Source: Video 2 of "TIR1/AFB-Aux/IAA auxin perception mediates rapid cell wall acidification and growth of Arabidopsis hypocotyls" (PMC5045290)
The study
The authors use segments of three-day-old, dark-grown Arabidopsis thaliana hypocotyls, decapitated and kept on auxin-free medium to deplete endogenous auxin, and ask how auxin is perceived and how it relates to cell wall pH and elongation.

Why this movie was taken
It is a comparison for the auxin treatment. Fusicoccin (FC), a fungal toxin that acts on the plasma-membrane H+-ATPase proton pump without going through auxin signalling, is given at 5 µM at time 0. The segment expresses the apoplastic pH sensor apo-pHusion: mRFP (magenta) is insensitive to pH, GFP (green) is quenched by low pH. In the overlay, cell walls look white at higher pH and magenta at lower pH. Single-panel confocal time-lapse; the printed clock (hh:mm) runs from -00:15 to 01:20 over 20 frames, about 5 min apart. The label "FC" marks the treatment. Scale bar 50 µm.

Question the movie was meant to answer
Does apoplastic pH or the size of the segment change after fusicoccin is added, and if so, when and where?

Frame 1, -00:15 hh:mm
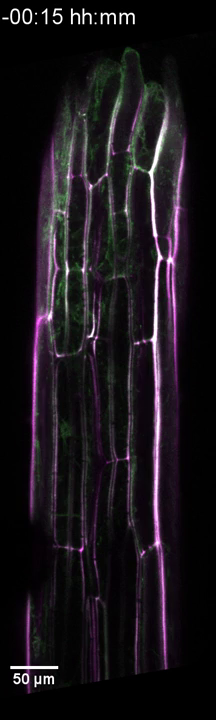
This is the cut end of a hypocotyl segment, an organ that lengthens without dividing: turgor presses on the walls of long cell files, and the walls' resistance sets how fast they stretch. Plasma-membrane H+-ATPases pump protons into the wall, where low pH is thought to activate expansins and loosen the links between polymers, while the hyperpolarised membrane helps drive solute uptake. Auxin normally raises pump activity. Fusicoccin bypasses that signalling by stabilising 14-3-3 binding to the pump's C-terminus, so the experiment asks whether pump activation alone acidifies the wall and lengthens the segment.

Fifteen minutes before the toxin, the auxin-depleted cells have largely unquenched inner walls: GFP accompanies mRFP along many longitudinal and cross walls, most strongly in one file boundary near the flank, which is too bright to rank by pH. The outer flanks and some inner walls are mRFP-dominated, so the apoplast probably starts unevenly acidic, although depth and sensor abundance could contribute. The fine GFP network inside cells near the cut is probably sensor in the near-neutral secretory pathway. Rounded cells protrude at the cut, probably because they have lost their neighbours' support. One frame cannot give a growth rate; it sets the baseline for pH and length.

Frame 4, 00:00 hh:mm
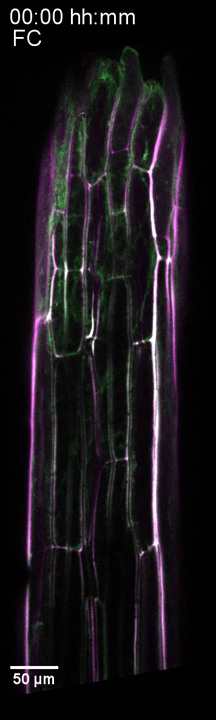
The cell walls nearest the cut have probably begun to acidify, and the segment has not yet lengthened. Over the 15-minute baseline the cells keep their length, but wall pH is not perfectly steady: GFP rises relative to mRFP in nearly all walls, including basal ones, between the first two frames and then levels off, perhaps as the segment settles after handling. In the frame marked FC the bright file boundary then loses GFP, by about a third at its exposed end and about a sixth just below its first junction; from the second junction toward the base it is nearly unchanged. Neighbouring walls at the cut and the adjacent flank shift by roughly 10–25%. GFP inside the cells persists, which argues against a general loss of GFP signal.

This pattern suggests that fusicoccin, evidently applied just before this frame, enters through the cut, where no cuticle blocks it, and switches on pumps already in the membrane, a step that needs no new protein. A single frame cannot exclude a small focus shift or the fresh solution itself changing wall pH. Cross walls keep their spacing, so any acidification precedes measurable growth. The shifting internal GFP strands show that the cytoplasm remains mobile.

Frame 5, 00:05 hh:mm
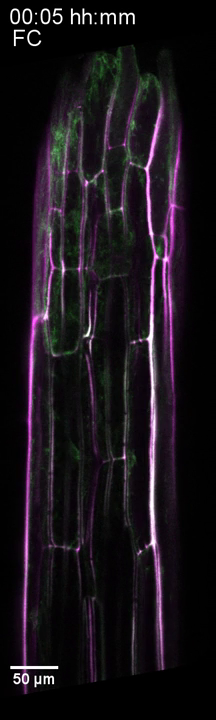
The walls near the cut are acidifying further, the change has moved deeper into the tissue, and the cells at the cut have started to elongate. Along the bright file boundary, the stretches below the first and second junctions, which still kept much of their GFP at the moment of treatment, now shift toward mRFP; nearest the basal junction the same wall remains unquenched. Inner walls of the upper half lose GFP too, several by 15–25%, and some thinner basal walls by about 10%, so this is a tissue response and not peculiar to one wall. The steady mRFP and persistent GFP inside the cells argue against focus or bleaching.

The advance from the cut probably reflects fusicoccin spreading along the apoplast and activating resident H+-ATPases as it arrives, although protons diffusing within the wall could contribute. Upper cross walls in several files move 2–3 µm away from the basal ones in this step, against about 0.5 µm or less before. Cells near the cut gain 2–4% while the basal cells keep their length, so elongation begins where the walls acidified first. In maize coleoptiles fusicoccin likewise starts growth and proton extrusion within minutes (PMC8125996).

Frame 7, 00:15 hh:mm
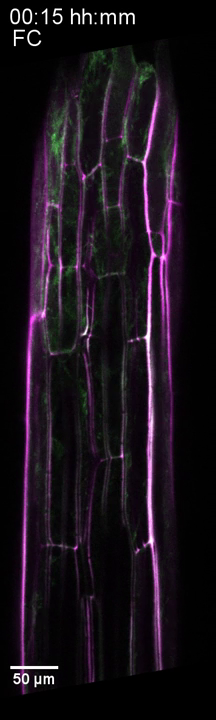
The cells near the cut are elongating steadily, and acidification has now reached the basal end of the visible tissue. Along the bright file boundary, the basal stretch that was still unquenched at 00:05 loses about a fifth of its GFP relative to mRFP, and the basal cross walls shift similarly, while some inner walls change little. The front has therefore crossed roughly 400 µm within about 10–15 minutes. GFP persists inside cells near the cut, so quenching looks largely confined to the wall.

Upper cross walls move about 2.5–3 µm away from the base in both successive steps, which confirms the growth seen at 00:05. Cells just below the cut gain roughly 4–6% in length in 10 minutes, the next cell of the central file about 3%, and the tier below that about 1%, while the long basal cells do not change. Local stretching fits loosening where the pumps were activated first, probably through acid-activated expansins, with pump-driven ion uptake helping to sustain turgor. The basal wall is acidifying without measurable stretch, perhaps because loosening lags, a pH threshold is unmet or these older walls are stiffer. Swelling of unsupported cells at the wound could also contribute near the cut.

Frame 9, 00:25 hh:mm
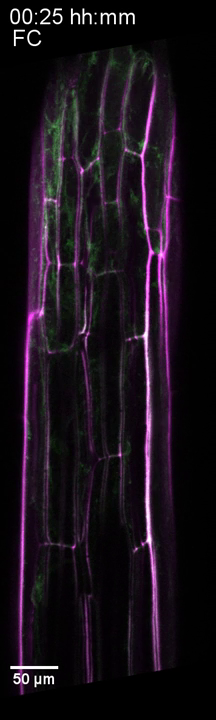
The cells nearest the cut keep elongating, and the growth is directed along the axis. Cross walls there are carried away from the base in both steps. Neighbouring files lengthen by about 3–5% in 10 minutes with no clear widening, while the long cells toward the base change by less than 1%. The central file stretches even one cell below those at the wound, where neighbours still support it, which weakens simple wound swelling as the cause. Lengthening without widening means the loosened walls still resist sideways stretch, presumably through their cellulose. In Arabidopsis hypocotyls, auxin- and fusicoccin-induced growth is lost in a mutant that lacks normal crossed cellulose layers, so simple transverse hoops may not be the whole explanation (PMC7260726).

The rapid phase of acidification is ending. GFP falls only slightly further across the walls: the bright file boundary shifts a little more toward mRFP as far as the middle of the tissue, and its most basal stretch holds the lower level reached at 00:15. Growth remains graded although the basal walls have also acidified, so wall pH alone does not set where cells stretch. Pump-driven solute uptake or differences in wall stiffness could contribute.

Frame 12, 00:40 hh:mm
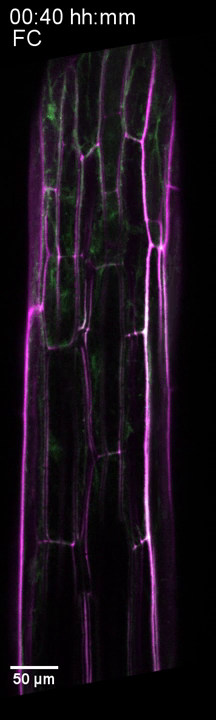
The cells near the cut are elongating faster, and the stretching now clearly reaches the tier below them. The long upper cell beside the bright file boundary lengthens by about 7% in 15 minutes, and the cell beneath it by about 3–4%. Neighbouring files in the same zone gain roughly 4–7%. Spacing between files hardly changes. The long basal cells gain only about 1%, but agree across two files, so they may be starting to stretch. Upper cross walls leave the base at about 4–5 µm per five minutes by the last step, against about 2.7 µm before, so growth is speeding up.

The walls keep acidifying, but slowly. GFP falls a little further relative to mRFP near the cut, along the flank and at the base, whereas the middle stretch of the bright boundary and some inner walls near the cut regain some, possibly from a changed focal plane. Growth therefore accelerates after most of the GFP loss is over. Probably walls held at low pH go on being loosened, with turgor extending them and pump-driven solute uptake helping to maintain it. The slower basal response could reflect stiffer walls.

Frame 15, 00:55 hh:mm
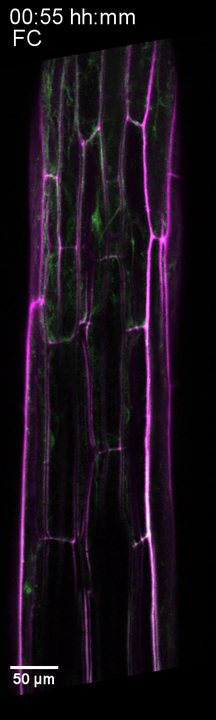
The cells nearest the cut are still elongating without slowing, at the faster pace reached at 00:40. The long upper cell beside the bright file boundary gains about 7% in 15 minutes, neighbouring files about 6%, and the tier below roughly 3%. Most upper cross walls move about 12–15 µm away from the base, those closest to the cut slightly more, while the files do not widen. The long basal cells gain about 1.5–2.5% in three files, which strengthens the view that the base is beginning to stretch, some 40 minutes after its walls began to acidify.

The middle stretch of the bright boundary shifts toward mRFP within the first five minutes and stays there, and the stretches nearer the cut shift further as well, so the upper walls are probably still acidifying slightly. Nearest the basal junction and below it, GFP stops falling and begins to creep back. Averaged over the tissue, the walls have therefore levelled off at their lowest GFP relative to mRFP so far. Continued pumping probably keeps the walls extensible while solute uptake sustains turgor. The GFP-rich strands inside cells keep rearranging, so the growing cells remain active.

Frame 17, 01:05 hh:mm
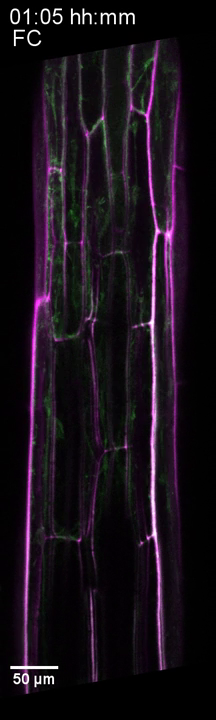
The cells nearest the cut keep elongating along the axis, showing that the response to fusicoccin is still sustained after an hour. Upper cross walls move about 9–11 µm away from the basal junctions in 10 minutes, the same pace as before. The upper cells gain roughly 4–6%, the cells below them about 1.5–3%, and the long basal cells about 1% in three files, so slow stretching at the base continues.

GFP now partly returns in walls farther from the cut. The bright boundary stays mRFP-dominated near the cut, but its middle and basal stretches regain GFP over both steps, and many basal walls shift weakly the same way. The middle and basal apoplast may have become less acidic, for example if proton leak or uptake coupled to solute transport begins to offset pumping. However, the segment drifts sideways by about 5 µm in the last step, so a changed focal plane could also explain it. Either way, growth holds its pace without any further fall in wall pH, probably because already loosened walls keep yielding to turgor, supported by pump-driven solute uptake.

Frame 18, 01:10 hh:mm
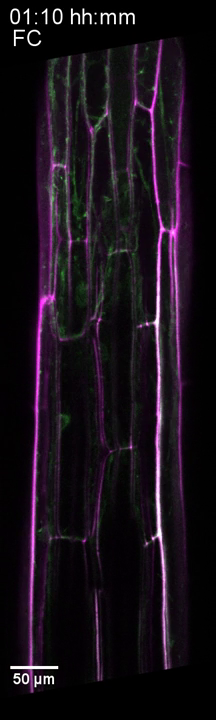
The cells nearest the cut are still elongating, and stretching remains concentrated at that end. Their upper cross walls move another 5 µm or so away from the basal junctions in five minutes, the same pace as before. The upper cells gain roughly 2%, the cells below them 1–2%, and the long basal cells about half a percent. The basal change is too small to judge from one step, but it continues the slow, consistent gain of the earlier intervals.

The bright boundary keeps its gradient, mRFP-dominated toward the cut and richer in GFP toward the base, where it has gained slightly more. Fusicoccin-activated pumps are probably holding the acidity near the cut while turgor extends the loosened walls. More GFP strands and a diffuse oval body, possibly the nuclear region, appear inside upper cells; a focus shift during the continuing sideways drift, or cytoplasmic movement, explains them better than wall alkalinisation.

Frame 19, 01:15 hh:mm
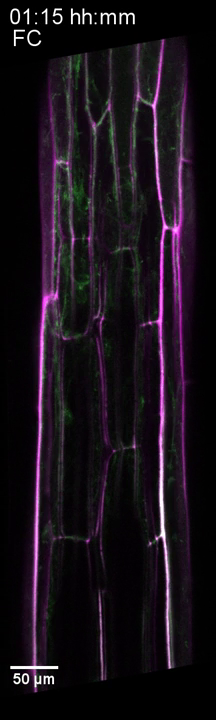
The cells nearest the cut are still elongating along the axis, so the growth response persists 75 minutes after fusicoccin. Their upper cross walls move another 4.5–5.5 µm or so from the basal junctions in five minutes, as fast as before. The upper cells gain about 2%, the cells beneath them about 1%, and the long basal cells about half a percent, so stretching remains graded from the cut.

The walls shift in opposite directions at the same time. The middle stretch of the bright boundary loses GFP relative to mRFP, whereas its upper stretches and both flanks regain it, and the wall nearest the base stays GFP-rich. Averaged over the tissue there is almost no change. Abrupt, opposed shifts in adjoining stretches of one wall, while the segment is still drifting sideways, are better explained by tilt or focus than by pumps changing activity, so this step says little about wall pH. Loosened walls probably continue yielding to turgor. GFP-rich bodies appearing in a flank cell suggest its cytoplasm is still moving.

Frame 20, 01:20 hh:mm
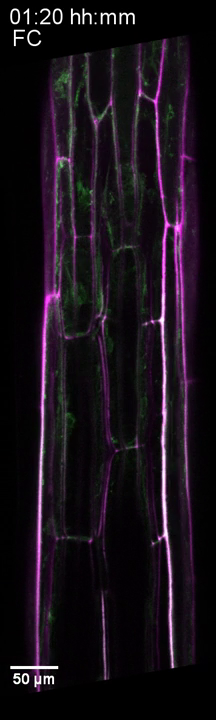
The cells nearest the cut are still elongating 80 minutes after fusicoccin, at close to the earlier pace. In three files their upper cross walls move 4.5–5 µm farther from the basal junctions. The long upper cell beside the bright boundary gains about 1.5%, the one beneath it about 1%, and the basal cells about half a percent.

The shifts seen at 01:15 largely reverse: the middle stretch of the bright boundary regains GFP, while the stretches nearer the cut return toward mRFP. Such rapid reversals favour tilt or focus over real pH swings. The broader partial return of GFP toward the base remains, whether from less acidic walls or the changed plane.

Across the movie, acidification begins at the cut and reaches the basal end of the visible tissue within about 10–15 minutes, without added auxin, whereas axial growth stays strongest near the cut. Pump activation therefore probably suffices to loosen walls, with solute uptake sustaining turgor. Because basal walls also acidified early, stiffer or older walls explain their weak growth better than failure of the toxin to reach them, although a smaller pH change there could contribute.

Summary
Hypocotyl cells lengthen when turgor stretches walls that have become extensible. Fusicoccin locks the plasma-membrane H+-ATPase in its active state, so protons enter the wall and the hyperpolarised membrane can drive solute uptake. During the 15-minute baseline the auxin-depleted cells kept their length; GFP rose slightly in nearly all walls after the first frame, and the flanks were already more mRFP-dominated than many inner walls. From 00:00 walls lost GFP relative to mRFP, first at the cut, then through the middle at 00:05 and at the base by 00:10–00:15. The averaged ratio had fallen by about a third at 00:15 and by over 40% at its lowest, around 00:45–00:55; it then partly recovered, mainly toward the base, during sideways drift. Growth began near the cut by 00:05. Upper cross walls left the base at about 2.7 µm per five minutes until 00:25, then sped up to about 4–5 µm by 00:40–00:50 and held that pace. By 01:20 the long upper cell beside the bright boundary was about 44% longer, the cell beneath it about 15% and the long basal cells about 5%, mostly after 00:40. Files did not widen.

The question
Yes to both. Wall pH probably falls from 00:00 near the cut and by 00:10–00:15 across the visible tissue, including inner walls, flanks and base; compare -00:05 with 00:15. Elongation runs axially from 00:05 to 01:20, fastest in the upper tiers and slow at the base. Near the cut acidification leads growth by only about a frame; at the base it leads detectable stretching by roughly half an hour. mRFP stays nearly constant and GFP persists inside cells, so bleaching is unlikely. The pH change is uncalibrated, the brightest wall is partly saturated, and late fluctuations are probably tilt or focus. The cut end leaves the field, so whole-segment length cannot be measured, and no solvent control is shown. In the companion auxin-treated segment, GFP also rises after the first frame but does not drop in the frame marked with treatment; most of its fall comes by about 20 minutes and is greater away from the cut. The immediate fall here is therefore unlikely to be only a response to adding liquid.

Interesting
1. Growth is strongest where cells are shortest, although basal walls acidified almost as early. In the authors' protocol the apical region is imaged (PMC5798589), and dark-grown hypocotyl cells elongate from base to apex with time (PMC7260726), so the cells near the cut are probably younger, with more extensible walls. The growth gradient is clear; its cause is uncertain. Fusicoccin could be applied to segments cut at different heights, with wall stiffness measured along them.

2. Growth nearly doubles its pace after most of the GFP loss is over, then holds it while GFP partly returns. Loosening may build up at sustained low pH, or solute uptake may become limiting. I am confident in the acceleration and less so in the pH recovery. Calibrated, unsaturated ratio imaging, acidic buffer without fusicoccin, and fusicoccin in neutral buffer or with altered external potassium would help separate these.

3. Flank walls are mRFP-dominated before treatment, while many inner walls are not, yet both lose GFP after fusicoccin. Outer tissues may keep more acidic walls even without auxin, but depth or sensor abundance could mimic this; I am unsure. Calibrated depth stacks and a pH-insensitive sensor pair would test it.

